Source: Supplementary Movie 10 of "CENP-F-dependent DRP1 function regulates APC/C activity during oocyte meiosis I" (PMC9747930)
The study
The authors work on mouse oocytes maturing in culture through meiosis I. They ask what the protein DRP1, best known for its part in mitochondrial fission, does in the cell cycle. They remove it quickly with Trim-Away: the oocyte is injected with Trim21 mRNA plus an antibody against DRP1, so that the antibody-bound protein is degraded.

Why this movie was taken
It is the DRP1-depleted half of a pair; the control oocyte (TRIM21 + IgG) is in a separate movie. The single panel shows one live oocyte also injected with eGFP-cyclin B1 mRNA (green; brightness reports the amount of tagged cyclin B1). Injected oocytes were held in milrinone for 2 h, then released to mature in nocodazole, a microtubule-depolymerising drug used here to activate the spindle assembly checkpoint. Confocal imaging, 40x objective. The printed clock (h:m) runs from 00:00 to 14:00, counted from nuclear envelope breakdown. No scale bar is visible in the first and last frames.

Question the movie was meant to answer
How do the level and distribution of eGFP-cyclin B1 behave over time in a DRP1-depleted oocyte kept in nocodazole?

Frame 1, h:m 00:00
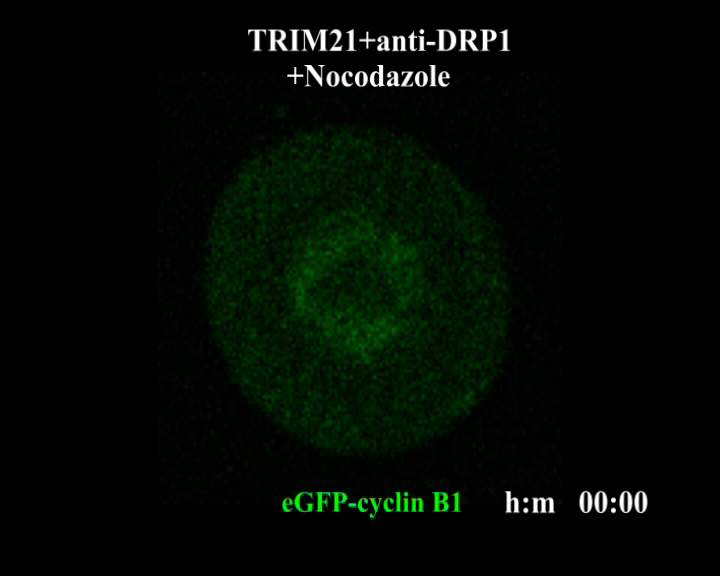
This mouse oocyte is starting meiosis I, and its cell-cycle state depends on how much cyclin B1 it holds. Cyclin B1 binds and activates CDK1, which drives nuclear envelope breakdown and keeps the cell in M phase. The oocyte normally makes cyclin B1 for hours, until APC/C-Cdc20 marks it for destruction and allows anaphase and polar body extrusion. Unattached kinetochores restrain APC/C through the spindle assembly checkpoint. Nocodazole removes the microtubules they need, so a working checkpoint should keep cyclin B1 from being degraded. The experiment asks whether that still holds once Trim21 and the antibody have removed DRP1. Because the reporter is translated from injected mRNA, its level reflects synthesis minus destruction.

At time zero, envelope breakdown, the oocyte holds little eGFP-cyclin B1: signal is faint through the cytoplasm and richer in a broken, uneven ring around a darker centre. The ring probably marks cytoplasm around the former germinal vesicle, where mitochondria and ER gather in mouse oocytes at this stage, with cyclin B1 not yet evenly mixed into the nuclear space. It could instead be protein inside the nuclear region, around the nucleolus; without a DNA or membrane marker, the frame cannot decide. One dim frame says nothing yet about checkpoint strength.

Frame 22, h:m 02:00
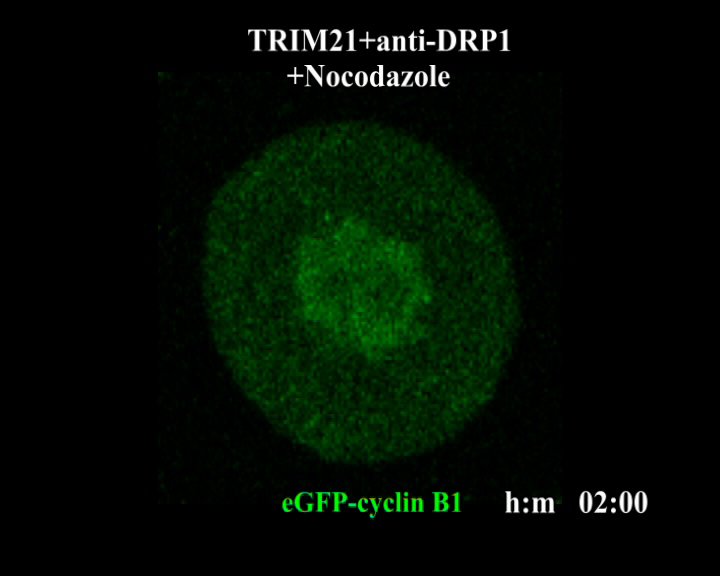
The oocyte is accumulating cyclin B1, so synthesis is outpacing destruction. eGFP-cyclin B1 barely moves in the first half hour, then climbs steadily, reaching about 1.5 times its starting level by 2 h in both the central region and the outer cytoplasm. This doesn't yet test the checkpoint: unperturbed mouse oocytes also build up cyclin B1 at this stage, hours before APC/C-Cdc20 normally triggers its loss.

The central region keeps more cyclin B1 than its surroundings, and its darker core largely fills between about 1 and 2 h, turning the ring into an irregular, patchy mass. My earlier suggestion of incomplete mixing can't explain the lasting enrichment, because a freely diffusing protein should even out within minutes; retention is more likely. Cyclin B1 may bind organelles or chromosome-associated material there. In other work, partial Drp1 knockdown made mitochondria cluster tightly around the mouse meiotic spindle (PMC6959240), and oocytes lacking DRP1 aggregate several organelles, which might contribute, and clumps moving inward could fill the core. A slight focal shift could also do so.

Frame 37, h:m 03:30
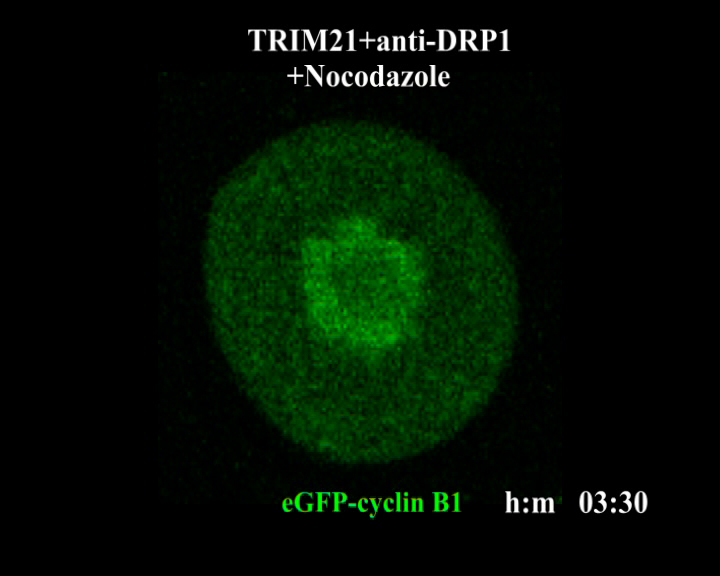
The oocyte keeps making cyclin B1 faster than it destroys it: eGFP-cyclin B1 rises gradually in both the central region and the outer cytoplasm, with no drop. APC/C therefore isn't driving a net loss yet. That fits a working checkpoint, but also the normal build-up of early meiosis I, so the test of DRP1 loss still lies ahead.

Cyclin B1 stays concentrated centrally, and from about 2.5 h it again forms a thick, lobed ring around a dimmer core. This corrects my earlier note: the core's filling didn't last, so clumps moving in for good is unlikely, and a focal shift or brief rearrangement fits better. The core still holds more cyclin B1 than the cytoplasm just outside the ring. If nocodazole has removed the microtubules, spindle binding can't explain this retention. Clustered ER and mitochondria around the former nuclear area, perhaps enclosing the chromosomes, remain a plausible but unlabelled scaffold.

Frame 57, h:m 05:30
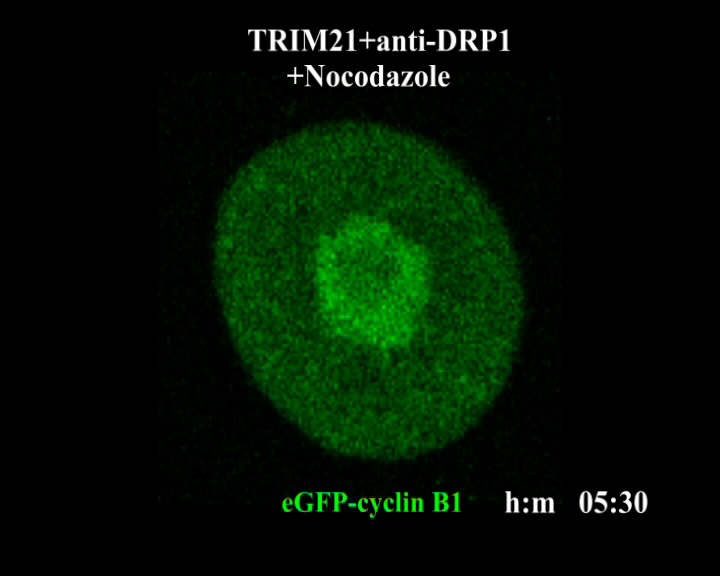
The oocyte is still adding cyclin B1 faster than it destroys it. eGFP-cyclin B1 rises steadily in the outer cytoplasm and the central region, with no dip. The timing now makes this more informative: in unperturbed mouse oocytes, APC/C often begins lowering cyclin B1 some 4 to 6 h after envelope breakdown, though this varies with strain and culture. Continued accumulation at 5.5 h therefore fits checkpoint restraint of APC/C, but a late onset of destruction or strong translation of the injected mRNA could also hide some turnover.

Cyclin B1 remains held in the central ring, whose outline becomes somewhat narrower and more compact after about 4 h, while its core stays dimmer. The scaffold holding it may be tightening slightly around the former nuclear area. With microtubules presumably gone, actin or organelle-organelle adhesion could do this, though a change in optical section could too. Since both compartments gain signal, the ring is not simply drawing cyclin B1 from the cytoplasm.

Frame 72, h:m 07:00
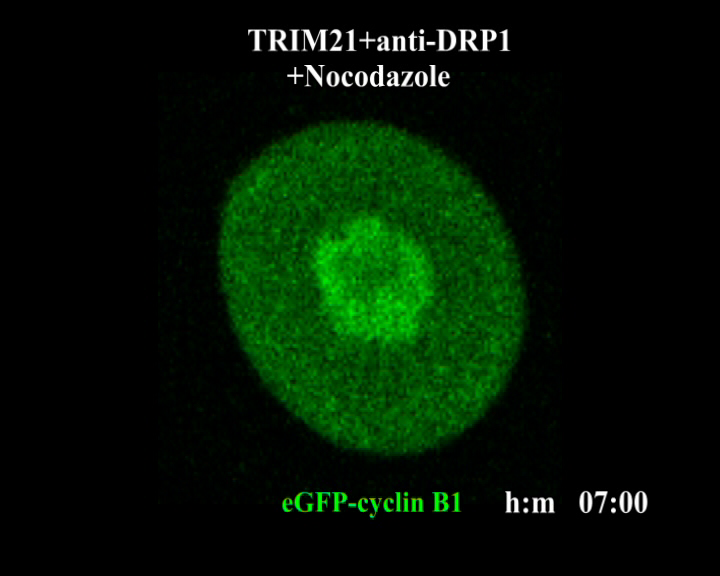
The oocyte is adding cyclin B1 faster than before: in the outer cytoplasm eGFP-cyclin B1 rises by about 30% between 5.5 and 7 h with no dip, and no polar body is seen in this section. Destruction is often under way by now in unperturbed oocytes, and a DRP1-depleted oocyte from the same study, matured without nocodazole, had lost most of its cyclin B1 and formed a polar body by about 6 h. APC/C-Cdc20 is therefore probably being held back here by nocodazole, which means the checkpoint can at least start to work after DRP1 depletion. The IgG control in nocodazole climbs similarly over this interval, so the two do not yet differ.

The outer cytoplasm gains proportionally more cyclin B1 than the central ring, so the contrast between them softens a little. The ring's binding sites may be nearing saturation, leaving new protein in the soluble pool. The ring keeps its size, lobed edge and dimmer core, so the tightening I suggested earlier has not continued; the scaffold holding it, whatever its identity, appears stable.

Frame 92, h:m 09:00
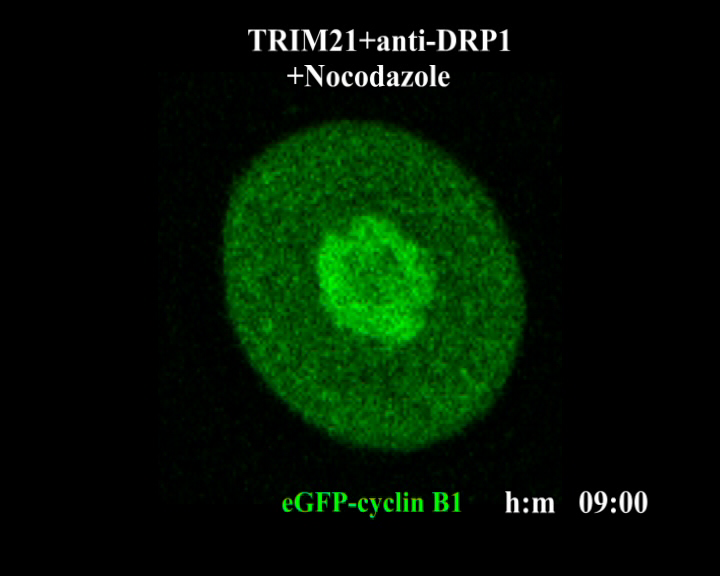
The oocyte stops accumulating cyclin B1. In the outer cytoplasm eGFP-cyclin B1 creeps up to a peak at 8 to 8.5 h, then slips back by 9 h to its 7 h level; no polar body is seen. Synthesis and destruction now roughly balance. The companion IgG control in nocodazole gains about another 30% over these two hours, so reporter mRNA is still being translated there and bleaching does not hold its signal down. Destruction catching up in the DRP1-depleted oocyte is therefore the likelier reason for the plateau, although a smaller mRNA dose or weaker translation in this one cell remains possible. A fully active APC/C-Cdc20 would produce a steep fall, so restraint is probably leaking rather than gone.

The central ring brightens by about 10% and becomes better defined around its persistent dim core. This argues against my earlier idea that its binding sites were nearing saturation. The scaffold may be binding more cyclin B1 or packing more densely, or protecting its bound pool while the soluble pool turns over; a small focal change could contribute.

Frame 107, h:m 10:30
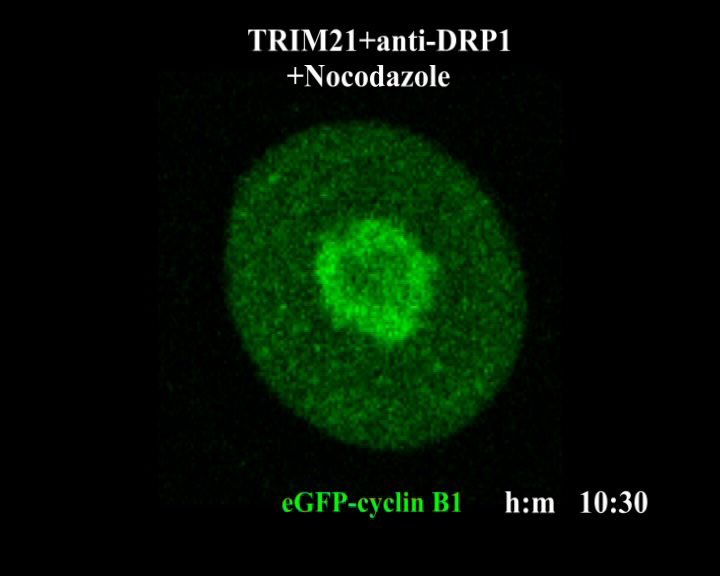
The oocyte has tipped into a clear net loss of cyclin B1. eGFP-cyclin B1 in the outer cytoplasm falls by nearly a quarter between 9 and 10.5 h, almost all of it after 9.5 h, while the central ring loses only about 5%. Destruction now exceeds synthesis, most likely because APC/C-Cdc20 is escaping checkpoint restraint: over the same interval the IgG control in nocodazole keeps gaining cyclin B1. In other work, nocodazole almost completely stops destruction of the APC/C substrate securin in normal mouse oocytes within about 15 min (PMC5665484), although low nocodazole still lets a cyclin B1 reporter that cannot bind CDK1 be lost gradually (PMC6416240). The fall is still slower than a normal exit: at its fastest it is about a third of the peak rate in the study's DRP1-depleted oocyte without nocodazole. No polar body is seen. Poor translation in this particular cell cannot be excluded.

The ring keeps its lobed shape and dimmer core, so its contrast with the cytoplasm grows. That supports a protected or slowly exchanging bound pool, and uniform photobleaching alone would not produce it. The ring's earlier brightening has not continued, making progressive recruitment less likely.

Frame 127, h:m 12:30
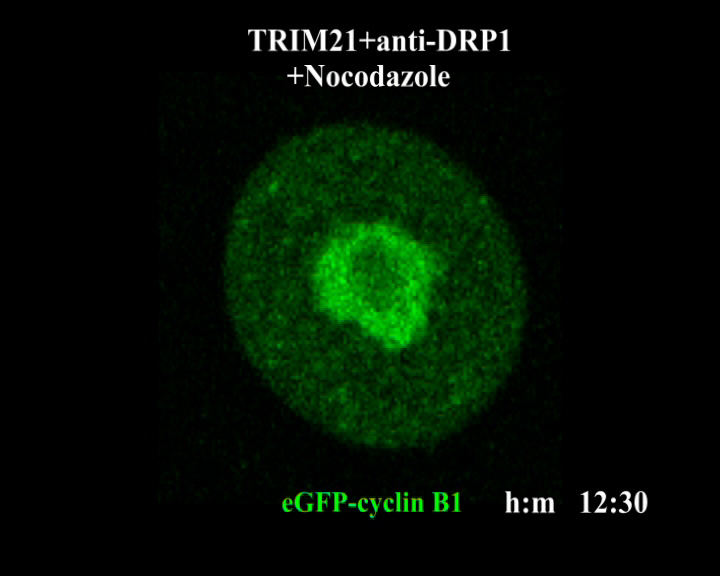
The oocyte keeps losing cyclin B1, mainly from its soluble pool. eGFP-cyclin B1 in the outer cytoplasm falls by about another fifth between 10.5 and 12.5 h, to a little under 60% of its peak, and no polar body is seen. In the study's DRP1-depleted oocyte without nocodazole, more than half was gone within about two hours of the peak, so APC/C is probably still partly restrained here. It is less restrained than in the IgG control, whose cyclin B1 goes on rising in nocodazole over the same hours. Checkpoint escape fits this better than waning mRNA translation, though one cell of each kind cannot settle it.

The central ring stays about as bright while the cytoplasm dims. A pool in rapid, unsaturated equilibrium with the soluble protein should have faded along with it, so cyclin B1 probably exchanges slowly there, occupies saturated sites, or sits in a scaffold that is packing more densely. The scaffold's outline changes: by 12.5 h a notch sets off one protruding lobe, while the ring's overall size and the width of its dim core stay about the same. Clustered organelles may be rearranging without microtubules, perhaps through actin, though a shift in optical section could contribute, since the core briefly looked fuller around 11.5 h.

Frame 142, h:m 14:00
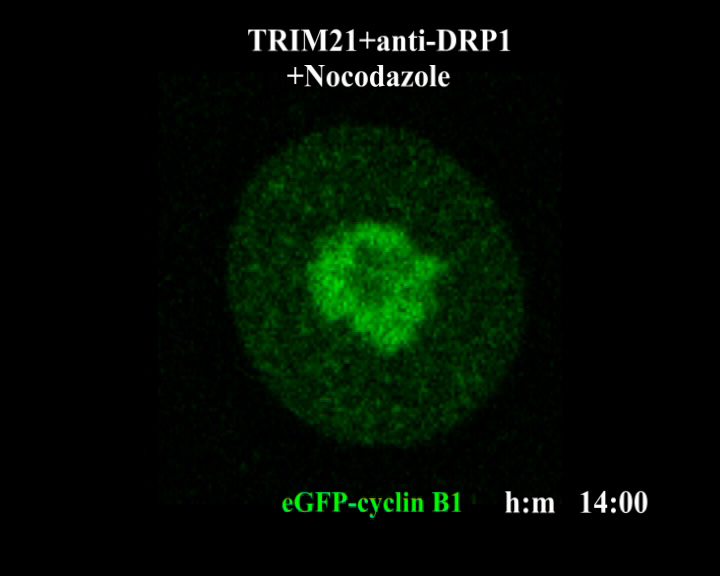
The oocyte ends the recording still losing cyclin B1, and faster: eGFP-cyclin B1 in the outer cytoplasm falls by a third between 12.5 and 14 h. It finishes at just under 40% of its peak and about 1.4 times its starting level, so most of the soluble protein it built up is gone. The IgG control in nocodazole ends near its maximum, so after DRP1 depletion the checkpoint signal is probably not holding APC/C-Cdc20 in check. Some restraint seems to remain: this loss took about 6 h, whereas the study's DRP1-depleted oocyte without nocodazole lost a similar fraction in about 2.5 h. No polar body is seen, but without microtubules its absence cannot show that the oocyte is still fully arrested.

The central ring also dims, by about a sixth, much of it in the last half hour. Its cyclin B1 is therefore probably slow to exchange or partly shielded from destruction rather than locked away, although a late focal shift or photobleaching could contribute. The scaffold keeps remodelling as a second lobe projects from the ring; its dim core keeps about the same size. Because the lobes persist through successive images, clustered organelles probably are rearranging, but a focal shift remains possible without an organelle marker.

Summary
In meiosis I, cyclin B1 activates CDK1 and holds the oocyte in M phase until APC/C-Cdc20 has it destroyed. Nocodazole should leave kinetochores unattached, so that the checkpoint restrains APC/C. This DRP1-depleted oocyte began at 00:00 with little eGFP-cyclin B1, already richer in a broken central ring. It accumulated cyclin B1 in cytoplasm and ring, fastest between 5.5 and 7 h, until the soluble pool peaked at 8 to 8.5 h, about 3.5 times its starting level. That pool then fell by more than 60% by 14 h, ending about 1.4 times its start. The fall was gradual but not shallow. The ring peaked at about 9.5 h and lost only about a quarter, while lobes formed on its outline. No polar body was seen in this section, although nocodazole alone prevents a normal spindle-driven division. The IgG control oocyte in nocodazole behaved differently: its cyclin B1 kept rising to near the display maximum, with no decline like this one.

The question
The level rises (00:00 to 08:00), plateaus briefly, then declines while nocodazole is still present (10:30, 14:00). The distribution is uneven throughout: cyclin B1 stays concentrated in a central ring, whose contrast increases as the cytoplasm fades (compare 07:00 with 14:00). Against the control, the decline most probably means that APC/C escapes the checkpoint after DRP1 depletion. Securin, a second APC/C substrate, points the same way: in the study's nocodazole movies it falls by over 40% from its peak by about 9.5 h in a DRP1-depleted oocyte, but by only about 14% by 12 h in the IgG oocyte. Restraint is not wholly lost, because without nocodazole a DRP1-depleted oocyte lost a similar fraction of cyclin B1 in about 2.5 h, not 6 h. These are single cells, and mRNA dose, translation and bleaching could differ between them. The movie itself shows neither DRP1 removal nor checkpoint proteins; replicates, kinetochore Mad1 or Mad2, and a non-degradable cyclin B1 would test the explanation.

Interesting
First, the central pool outlasts the cytoplasmic pool after 9 h. Clustered ER or mitochondria may bind cyclin B1 and slow its exchange or shield it from APC/C. The difference is clear; the mechanism is a guess. It need not depend on DRP1 loss, because a central patch also outlasts the cytoplasm during cyclin B1 destruction in the IgG oocyte without nocodazole. Organelle markers and FRAP would test it, with free eGFP controlling for mere volume effects.

Second, cyclin B1 sits in one central ring here but in many scattered clumps in the IgG control in nocodazole. In other work partial Drp1 knockdown clusters mitochondria tightly around the meiotic spindle (PMC6959240), so DRP1 loss may gather the same organelles centrally. The late lobes, from about 12 h, may be further rearrangement without microtubules, perhaps through actin. The contrast between the two cells is clear, but how general it is, and whether focus adds to the lobes, is unknown. Mitochondrial and ER markers in several oocytes, with an actin inhibitor and three-dimensional imaging, would test this.

Third, cytoplasm just outside the ring holds about a tenth less cyclin B1 than cytoplasm nearer the cortex, for example at 03:30 and 07:00. Organelles may exclude it there, destruction may be faster locally, or light may be lost deeper in the cell. My confidence is low to moderate; co-injected inert fluorescent dextran and radial ratio profiles would separate these.

